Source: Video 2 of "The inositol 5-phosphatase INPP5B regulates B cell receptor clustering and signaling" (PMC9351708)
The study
The authors use the chicken B cell line DT40 to test whether the inositol 5-phosphatase INPP5B has a role in the response of the B cell receptor (BCR) to antigen. Both INPP5B alleles carry an auxin degron tag, so adding auxin makes the cells degrade the protein.

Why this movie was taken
It compares vehicle-treated control cells (left, "Vehicle") with auxin-treated, INPP5B-depleted cells (right, "Auxin") meeting surface-bound antigen. The BCR was prelabelled with Texas Red-conjugated monovalent Fab anti-IgM; the glass is coated with anti-IgM antibody as a surrogate antigen. Live TIRF microscopy (about 100 nm penetration depth) shows label at or very near the glass, starting as cells land. The display runs from grey through red and orange to yellow-white; this appears to be a pseudo-colour intensity scale, but the caption does not explain it. The printed clock runs from 00:00 to 05:59, apparently min:s, over 227 frames (about 1.6 s apart if evenly spaced). Scale bar 10 µm. Imaged at 39.5-41°C.

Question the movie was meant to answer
How does BCR label at the contact surface change over time in each condition, and do the two conditions differ?

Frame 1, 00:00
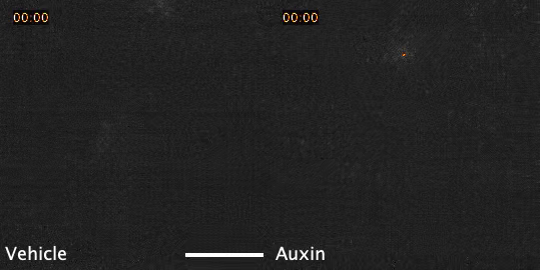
The system is a B cell meeting antigen fixed to a surface. Each DT40 cell carries IgM B cell receptors, and the anti-IgM on the glass can bind and hold them as antigen would. The Texas Red Fab is monovalent, so it should mark receptors without crosslinking them. In B cells generally, engaged BCRs gather into microclusters and recruit Lyn and Syk, PI3K and PLCγ2 then act on PI(4,5)P2, and actin remodelling spreads the cell. On antigen-presenting membranes retraction then draws clusters inward, whereas on anti-IgG-coated glass A20 B cells mainly kept spreading for 10 min [PMC6591008]. INPP5B removes the 5-phosphate from phosphoinositides such as PI(4,5)P2, a lipid that also helps tie cortical actin to the membrane. Its depletion could therefore alter signalling, receptor mobility or spreading; the experiment asks whether it does.

At this moment the cells have barely touched down. Because TIRF detects only receptors within about 100 nm of the glass, the nearly empty fields mean little BCR-bearing membrane is there yet, not that cells are absent. The control side has a faint, speckled patch a few micrometres long, probably the first membrane of a landing cell, and a second control cell already makes faint contact at the field edge. The auxin side has a small, brighter focus in a dim halo, perhaps a slightly earlier landing, so this difference cannot yet be assigned to INPP5B loss.

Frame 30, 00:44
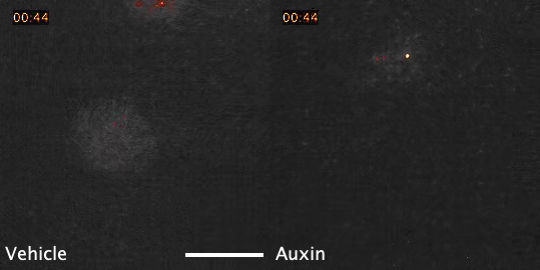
The control B cell is spreading its membrane over the antigen. Its BCR-bearing contact widens fairly steadily from a few micrometres to a roughly round disc about 10-11 µm across, its edge advancing near 0.1 µm/s. That pace suits actin-driven spreading set off by the first engaged receptors, though passive settling may contribute early on. Receptor label within the disc stays mostly diffuse, with only weak spots emerging from about 00:39, so contact area seems to grow ahead of obvious clustering, although dim clusters could have gone undetected. From about 00:41 the disc, a second control cell at the field edge and the bare glass between them all brighten together. A focus or illumination change probably contributes, so this jump cannot be read as sudden receptor capture.

The INPP5B-depleted cell keeps its bright focus almost in place, pushes contact out to one side by 00:14, and gathers smaller foci there by 00:36. Its receptors therefore can collect locally, but the footprint stays small and ragged. If it did touch down first, a late landing cannot explain this lag. Impaired spreading is possible, but one cell cannot establish it.

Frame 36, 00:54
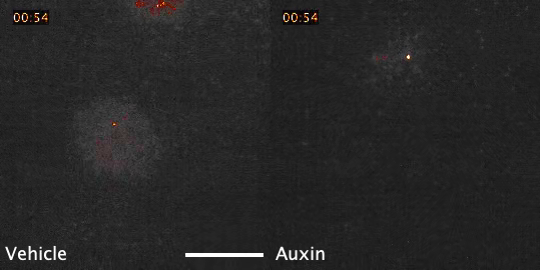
The control B cell is still gaining contact slowly, with its footprint at roughly 11-12 µm, and its first clear BCR focus now stands out. That focus brightens at about 00:47 where a weak spot was already present, then holds its place to 00:54 with weaker spots nearby. A fixed position suits receptors diffusing in and being captured by immobile anti-IgM, with no inward transport visible yet. However, the brightening that began near 00:41 continues in both control cells and across the bare glass. Much of the rise in label is therefore probably a focus or illumination change, not receptor accumulation. The block-shaped patches are compression, so cluster shapes there cannot be read.

The INPP5B-depleted cell, in a separate recording without this brightening, barely changes: its bright focus and the smaller pair stay put, and its ragged footprint hardly widens. Its captured receptors persist, but spreading does not follow. The suspected lag now rests on contact area rather than brightness, and still on a single cell.

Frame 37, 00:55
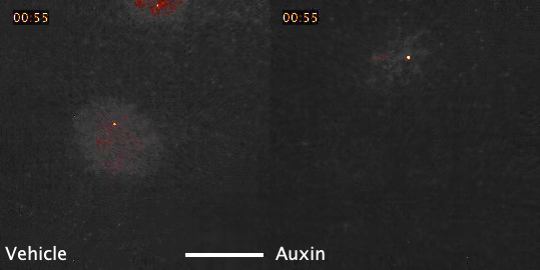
Neither cell changed measurably in this one-to-two-second step. The control B cell keeps its disc of about 11-12 µm, and its brightest BCR focus stays in place. That fits receptors held by immobile anti-IgM, although so short an interval could not reveal slow inward transport. Label in the inner disc looks patchier, but the background texture is redrawn across both fields at the same moment, so this is probably video coding rather than new microclusters forming. The brightening shared by the whole control field is now slowing, and the contact has kept the same outline.

The INPP5B-depleted cell also holds its bright focus and the weaker pair beside it within the same small, ragged footprint. Its local receptor capture therefore remains stable while its spreading still lags behind the control, but this frame adds no new evidence about the cause.

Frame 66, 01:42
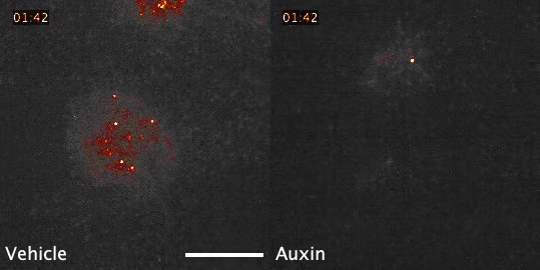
The control B cell is now assembling BCR microclusters while it still spreads slowly. New foci appear and persist one after another: a pair in the lower half by 01:18, one near the upper edge by 01:26, another at the upper flank by 01:42. The original focus holds its place and the footprint reaches about 14 µm. Foci arising where they stay, some at the periphery, suit local capture as membrane meets fresh antigen; inward transport is not visible. Diffuse label also climbs, so receptors are probably still being recruited, or apposition is tightening, though the glass around the cell brightens slowly too. The edge cell gains foci too.

The INPP5B-depleted cell forms no new stable bright focus, and its original one creeps about 0.7 µm, more than the roughly 0.2 µm drift of specks on the glass. Its dim, ragged contact spans perhaps 8-10 µm, so receptor accumulation lags more than area does. A second depleted cell begins to land below from about 01:05-01:10 as two faint spots of contact a few micrometres apart; by 01:42 it is still small and dim, about half a minute into its contact.

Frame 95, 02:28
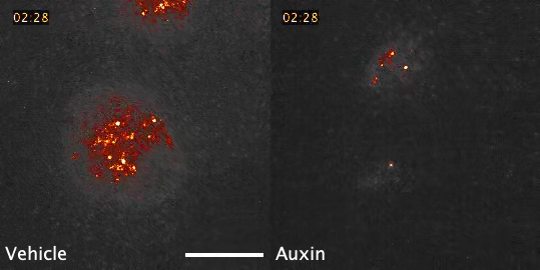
The control B cell is enriching BCR clusters in its inner contact while its thin margin advances to about 16-17 µm. Receptor label climbs throughout the interior, a new stable focus joins by 02:12, and older foci barely move. Capture from a still-growing receptor supply is therefore outpacing any inward transport. One flank stays receptor-poor although the membrane covers it, so enrichment does not simply track contact area. The upper-edge focus noted earlier fades by 01:58, so not every cluster persists.

The INPP5B-depleted cell now builds stable foci opposite its original one, from about 02:01, one of them where the weak pair has sat since 00:36, so clustering is delayed rather than blocked. The original focus moves over 1 µm inward while its neighbours do not, which argues against stage drift. Local cortical contraction or membrane retraction could pull it, since the contact is not expanding. The second depleted cell, about 80 s after its first signal, covers roughly 6 µm with one focus, less than the 12-13 µm the control had reached at that stage. That makes the lag harder to dismiss, though two cells remain few.

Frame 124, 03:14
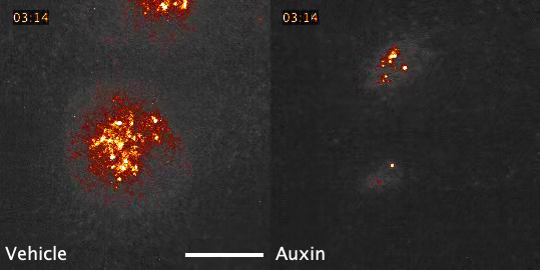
The control B cell is spreading much more slowly, its footprint now about 17-18 µm, and is putting further BCR capture into the contact it has. Receptor label between the inner clusters rises until by about 03:06 they join into a patchy central network, though the brightest foci stay put. Filling-in between fixed clusters suits continued trapping on immobile anti-IgM better than inward sweeping, although the display scale could exaggerate the merging. Sparse label also reaches the outer contact and begins to enter the receptor-poor flank, so that zone is delayed rather than excluded. The edge cell brightens too.

In the first INPP5B-depleted cell, the foci opposite the original one intensify, while a lower group shifts gradually inward by about 1 µm; the original has almost stopped. Such uneven movement suggests local cortical pulling, without wider spreading. The second depleted cell, about two minutes after its first signal, keeps one main focus, gains brighter receptor label in its other patch by 03:06 and does not expand. The control at that age spanned about 16 µm with several foci, so late landing alone poorly explains the deficit.

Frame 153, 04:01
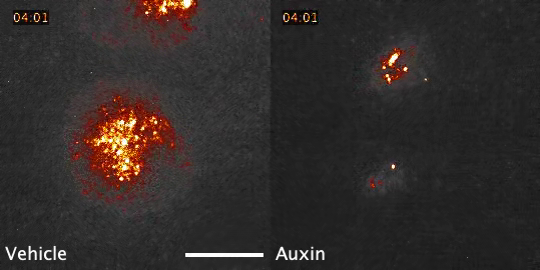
The control B cell has moved from spreading to consolidating its receptors. Its footprint stays near 17-18 µm while BCR label between the central clusters thickens until about 03:45, then levels off, though display saturation could hide further gain. The strongest foci keep their places and a few small ones appear near the rim by 03:53, so local capture continues without clear inward sweeping or contraction. The flank still carries little receptor, so its filling is slow. The edge cell is still extending a receptor-bearing margin.

The first INPP5B-depleted cell concentrates BCR within nearly unchanged contact. Neighbouring foci join into one elongated cluster, label fills in between it and the lower group, and the original focus stays put. Fusion by cortical pulling and added capture could both contribute. An isolated focus appears at its margin by 03:53. The second depleted cell strengthens its fainter patch but does not spread, nearly three minutes after first signal. Clustering therefore proceeds in both, while spreading and total receptor accumulation remain poor.

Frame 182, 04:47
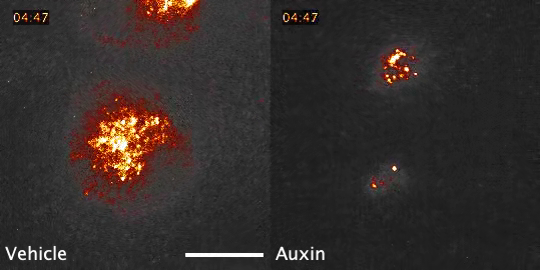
The INPP5B-depleted cell is now moving receptors inward instead of spreading. The isolated BCR cluster at its margin travels about 1.5 µm toward the others, mostly after 04:23, brightening as it nears them but still separate at 04:47. The central clusters stay nearly in place, so this is not stage drift, and the dim contact beyond the cluster draws back with it. Membrane retraction or actomyosin contraction could pull it at this pace, about 0.04 µm/s at its fastest, but actin is not labelled. The elongated cluster keeps its bar shape and grows a short hooked extension, with new foci alongside. The second depleted cell condenses its weaker patch into a compact focus but remains unspread over three and a half minutes after first signal.

The control B cell still consolidates within its contact of about 18 µm. Label between its central clusters thickens again after its brief plateau, while the strongest foci barely move and the poor flank remains sparse. The depleted cells can thus cluster and even transport receptors, yet accumulate far less.

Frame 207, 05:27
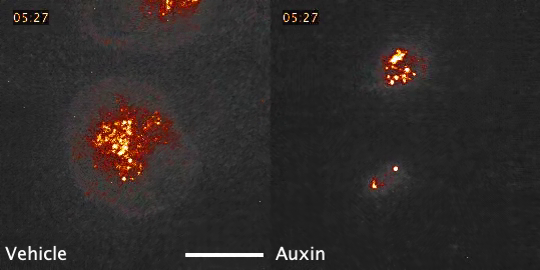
The control B cell's BCR signal now falls without any loss of contact area, and the whole control field falls with it. Label holds until about 05:00, then drops across the footprint of about 18 µm, fastest after 05:08, thinning the central network back to separate foci. These keep their places and the rim does not retract, so this is not contraction or inward sweeping. The edge cell dims in step despite its different stage, and so does the bare glass between the cells. A focus or illumination change is therefore the best explanation; endocytosis or membrane lifting off cannot be excluded as a smaller part, and bleaching alone should be more gradual.

The INPP5B-depleted cells, in a separate recording, do not dim. In the first, the elongated cluster persists, the lower foci brighten, and sparse receptor label appears at one flank from about 05:14. The second enlarges its weaker cluster but remains unspread. Capture continues slowly, so the narrowing intensity gap late on mostly reflects the fall in control signal, not recovery of the depleted cells.

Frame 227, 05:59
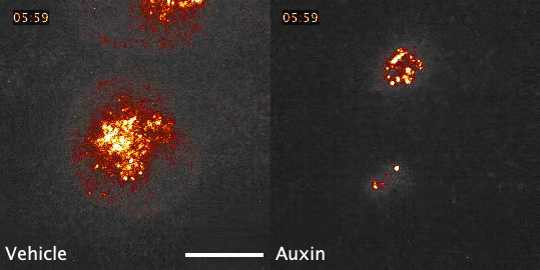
The control B cell regains its BCR signal, so its receptors had probably stayed in the contact. Label falls further until about 05:38, then climbs to 05:59 beyond its 05:27 level, with the same foci and central network returning in place. The edge cell and the bare glass dip and recover in step. This strengthens the case for a focus or illumination change over receptor loss, and means the narrowed intensity gap was largely apparent.

In the first INPP5B-depleted cell, the sparse flank label condenses into discrete foci by about 05:48 and brightens strongly where it lies, leaving a compact, roughly ring-like group of clusters. No clear inward shift accompanies this, so added capture or local clustering explains it better than contraction. The second depleted cell stays unspread, its weaker cluster only fluctuating.

Overall, the depleted cells cluster receptors but spread and accumulate them poorly. INPP5B thus probably supports spreading and BCR accumulation, though few cells are shown and actin and phosphoinositides are unseen.

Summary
DT40 B cells carry IgM receptors that bind anti-IgM fixed to the glass. Captured receptors gather into foci while the cell spreads and gains access to more antigen.

The control cell spread first, reaching about 10-11 µm by 00:44 with mostly diffuse BCR label. Stable foci multiplied from about 01:18. Spreading slowed at about 16-17 µm by 02:28 and ended near 18 µm, and receptors filled in between fixed foci into a central network until about 05:00. I saw no clear inward sweep of clusters, so local trapping is the simplest reading. The jump in brightness at 00:41-00:55, and the dip after 05:00 with partial recovery by 05:59, involved both control cells and the bare glass, and probably reflect focus or illumination.

The first INPP5B-depleted cell had a focus from 00:00 but kept a small, ragged contact. New stable foci appeared from about 02:01, and some clusters later moved inward, ending as a compact group about 5 µm across within a dim halo. The second, landing near 01:05-01:10, kept two main clusters and never spread. Actin and phosphoinositides were not labelled.

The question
The movie answers it partly. In controls, BCR label widens over a large contact and becomes concentrated centrally. In depleted cells it stays confined to a few clusters, which form late and brighten slowly. The difference in contact size appears by 00:55, is strong at 02:28 and 04:47, and persists at 05:59. The first depleted cell showed signal at 00:00, and the second lagged the control at equal age, so late landing cannot explain the deficit. INPP5B loss therefore probably impairs spreading and receptor accumulation while sparing cluster formation. Contact area is the firmer evidence, because control brightness includes shared optical changes. The study's recordings of other cells agree: a control cell with a PI(4,5)P2 sensor reached about 170 µm² and a depleted one about 60 µm², and at about 5 min LifeAct control cells covered about 140 µm² against 70-100 µm² in two depleted cells. However, only two cells per condition are visible here, one control is cut off by the field edge, and landing times, surface BCR levels and matched display scaling are unknown. Auxin itself is not controlled for here.

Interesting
1. Depleted cells move clusters without spreading. In the first, a marginal cluster travelled about 1.5 µm inward, mostly after 04:23, while control foci stayed put. Cortical pulling may dominate over protrusion, perhaps through altered PI(4,5)P2. In the study's separate LifeAct recordings, F-actin thins across control contacts but stays dense in depleted cells, which fits an altered cortex. The motion is fairly certain, the cause is not. Imaging BCR together with F-actin or a PI(4,5)P2 sensor in the same cell, inhibiting myosin II, and rescuing with wild-type or phosphatase-dead INPP5B would test this.

2. One flank of the control cell stayed receptor-poor from 02:28 to 05:59 despite dim label across it. Looser apposition, patchy antigen or a cortical barrier could explain it. I am confident of the pattern in this one cell only. A membrane dye with interference reflection, fluorescent antigen and single-receptor tracking would separate these.

3. The first depleted cell ended with a roughly ring-like cluster group (05:48-05:59). A lifted centre or an actin ring might shape it, but chance is plausible with so few clusters. Multi-angle TIRF with actin labelling, in many cells, would test it.

